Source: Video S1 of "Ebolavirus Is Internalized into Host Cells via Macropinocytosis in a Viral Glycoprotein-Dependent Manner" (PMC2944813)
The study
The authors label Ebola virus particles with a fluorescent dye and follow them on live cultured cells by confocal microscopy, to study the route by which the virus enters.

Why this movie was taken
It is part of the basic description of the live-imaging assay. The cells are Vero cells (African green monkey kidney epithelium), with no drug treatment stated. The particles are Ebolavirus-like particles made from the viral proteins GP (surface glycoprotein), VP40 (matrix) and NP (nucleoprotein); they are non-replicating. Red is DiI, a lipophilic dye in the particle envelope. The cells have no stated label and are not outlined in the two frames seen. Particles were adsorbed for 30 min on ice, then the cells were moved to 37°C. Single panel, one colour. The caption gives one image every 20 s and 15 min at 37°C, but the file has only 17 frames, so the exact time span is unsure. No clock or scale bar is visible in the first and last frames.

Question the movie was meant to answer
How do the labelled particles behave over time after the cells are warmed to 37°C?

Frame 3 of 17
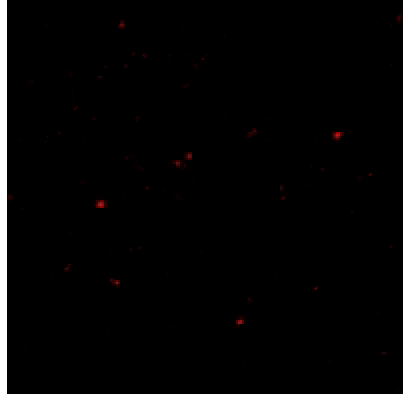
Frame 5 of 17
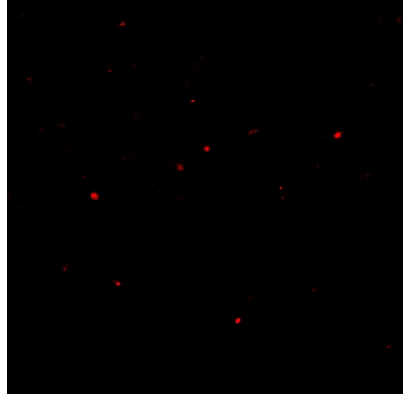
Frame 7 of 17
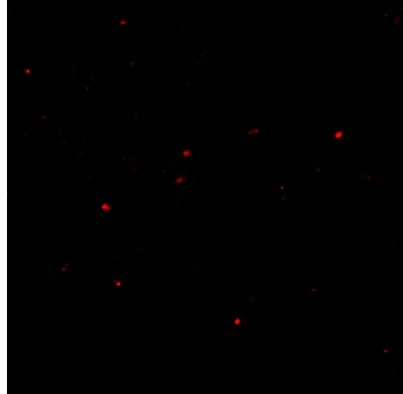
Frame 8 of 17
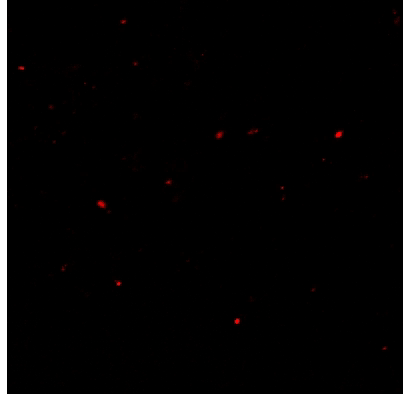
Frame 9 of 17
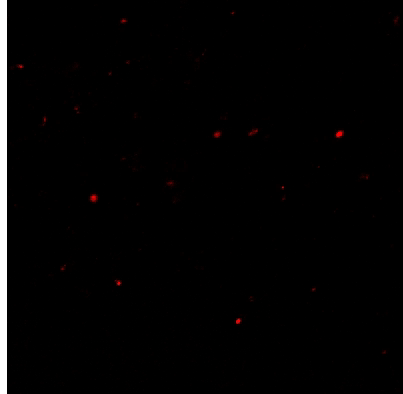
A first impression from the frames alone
The large cargo shuttles as a sawtooth, with abrupt jumps about every four frames. Seen in frames (positions estimated by eye from the close-ups): the large punctum makes its main rightward jumps between frames 2-3 (small), 6-7, 10-11 and 14-15. Between jumps it mostly creeps or steps back to the left, especially in 7-10, 11-14 and 15-17. The notes describe these as separate bursts and reversals, but in order they look like a repeating slow-return, fast-jump cycle. Bright neighbours do not jump in the same frames, so stage motion or frame handling cannot explain it. Inference: a random tug-of-war need not give a regular cadence. A load-and-release process could, such as an elastic tether or actin patch that is slowly dragged and then recoils, or a vesicle that repeatedly loses one motor team. Only four jumps are seen and the pattern was found after the fact. Sparse sampling could also alias a faster oscillation.

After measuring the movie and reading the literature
Large Ebola-particle spot swings back about every four frames
One large dye-labelled spot of Ebola-like particles (1 of 25 moving tracks examined) goes to and fro over about 4-5 micrometres, with its biggest rightward moves four frames apart; the spacing is more regular than shuffling its steps would give, but it rests on three large swings of one spot and its cause is untested.

Two decisive tests cannot be run here: a longer or faster recording, and motor or actin inhibition. So the mechanism is untested, and only position is measured.

The large bright spot in Video S1 really shuttles. Its four largest rightward steps fall between frames 2-3, 6-7, 10-11 and 14-15, as the first reader said. Near-still puncta move about a pixel while it moves 13-24, and the two other movers jump in other intervals, so stage motion and frame handling are excluded.

The cadence passed the first reader's main refutation test. Lag-4 step correlation is 0.68; shuffled steps give p=0.0003 for the best of lags 2-7, and 0.007 without the badly compressed opening frames. An automatic tracker finds the same peak, and it survives correction for all 25 moving tracks (p=0.0025), though not for choosing the pattern after seeing it. Against it, spectral power is not significant (p=0.10-0.33), and three well-separated events are equally spaced 14% of the time by chance. The evidence is three large swings and one small, insecure one.

The cadence was found in 1 of 25 tracks. It is absent from 2 of 2 other movers here and 22 of 22 tracks in four other virus movies, including when lags are matched to 150-215 s. Some of those tracks are imperfect. The control without GP has no mobile track.

The sawtooth shape is weaker: return steps reach 9-12 px, nearly two of the three jumps, and asymmetry is marginal (p=0.03-0.05). Figure S2A shows the same field. Its 10-minute panel matches frame 13 best, frame 16 second, implying about 50 s per file frame, not 20 s. The largest jump is then 4.6 um in about 50 s, an average slower than known motors. Abrupt recoil is therefore not shown, and aliasing cannot be excluded.

The best reading, about 70%, is confined bidirectional motor transport along a short track. The paper reports migration only; Figures S1, S2, S5 and 3 contain no tracks. The nearest paper opened, PMC4674899, describes stall-and-recoil of tethered endosomes, much faster and induced by light. What would be new is a regular cycle of a few minutes in one virus-carrying spot. I give that 12%; it needs the unthinned recording and more cargoes.

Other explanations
1. Genuine slow oscillator (load-and-release on an elastic tether, cyclic actin or contractile process): about 15%. FOR: shuffle p=0.0003, phase held through frame 15, some asymmetry. AGAINST: one spot, three large swings, 0 of 24 other tracks, return steps almost as large as jumps, jump speed unresolved; a toy threshold-release model also reaches the observed correlation in only 0.7% of runs. Untested: inhibitors, fast imaging.
2. Faster regular oscillation aliased by roughly 50 s sampling: about 10%. FOR: file appears thinned from the stated 20 s. AGAINST: needs already regular motion; 150-215 s cycle absent in more finely sampled S4, S5, S7 tracks, which does not test faster motion in this spot.
3. Stage motion, frame reorder, dropped frames, compression: about 3%. AGAINST: near-still puncta move <=1.2 px while this spot moves 13-24 px.
4. Identity swap or focus change: about 2%. AGAINST: largest mobile spot throughout, width 2.3-2.8 px, brightness falling slowly.

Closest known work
Nearest opened: PMC4674899 (passages): axonal endosomes show repeated gradual stalls then fast reversals, explained by dynein pulling an elastic tether and recoiling. Same: stall-and-jump shape along one axis. Different: laser-induced, nanoparticle cargo in axons, jumps under 2 um, up to 100 um/s; DiI endosomes rarely did so (<6%). New here, if real: a roughly regular 160-200 s spacing over 4-5 um in one virus-carrying spot.
PMC10662051 (passages): dynein plus kinesin-3 vesicles run, pause and reverse stochastically; no cadence in passages read.
PMC2940741 (passages): Ebola entry by macropinocytosis; no motility analysis found.
PMC6362069 (opened, but search terms matched only its reference list): PEDV tracked in Vero cells.
Abstract only: PMC2789326, PMC4493577, PMC3167862 (virus or endosome tracking).

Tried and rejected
Stage drift, frame swaps, shared neighbour motion: rejected. Step-shuffle, AR(1), memoryless-reset and uncorrelated-position nulls: 0.02-0.3% for the best-lag test, but spectral peak p=0.10-0.33. The lag test finds a simulated noisy four-frame sawtooth 99% of the time. My first scan of other movies used lags 1-8 in frames only, missing longer lags at 20 s sampling, and let tracks merge; replaced by exclusive linking and a time-matched test. The first version of that linker lost the large spot itself because its link radius was too small; the wider version recovers it. Two other tracks gave best-lag p<0.05 (S4 lag 6, 0.03; S5 lag 2, 0.01, a persistent mover), at other periods. 20 s per frame: not supported by Figure S2A.

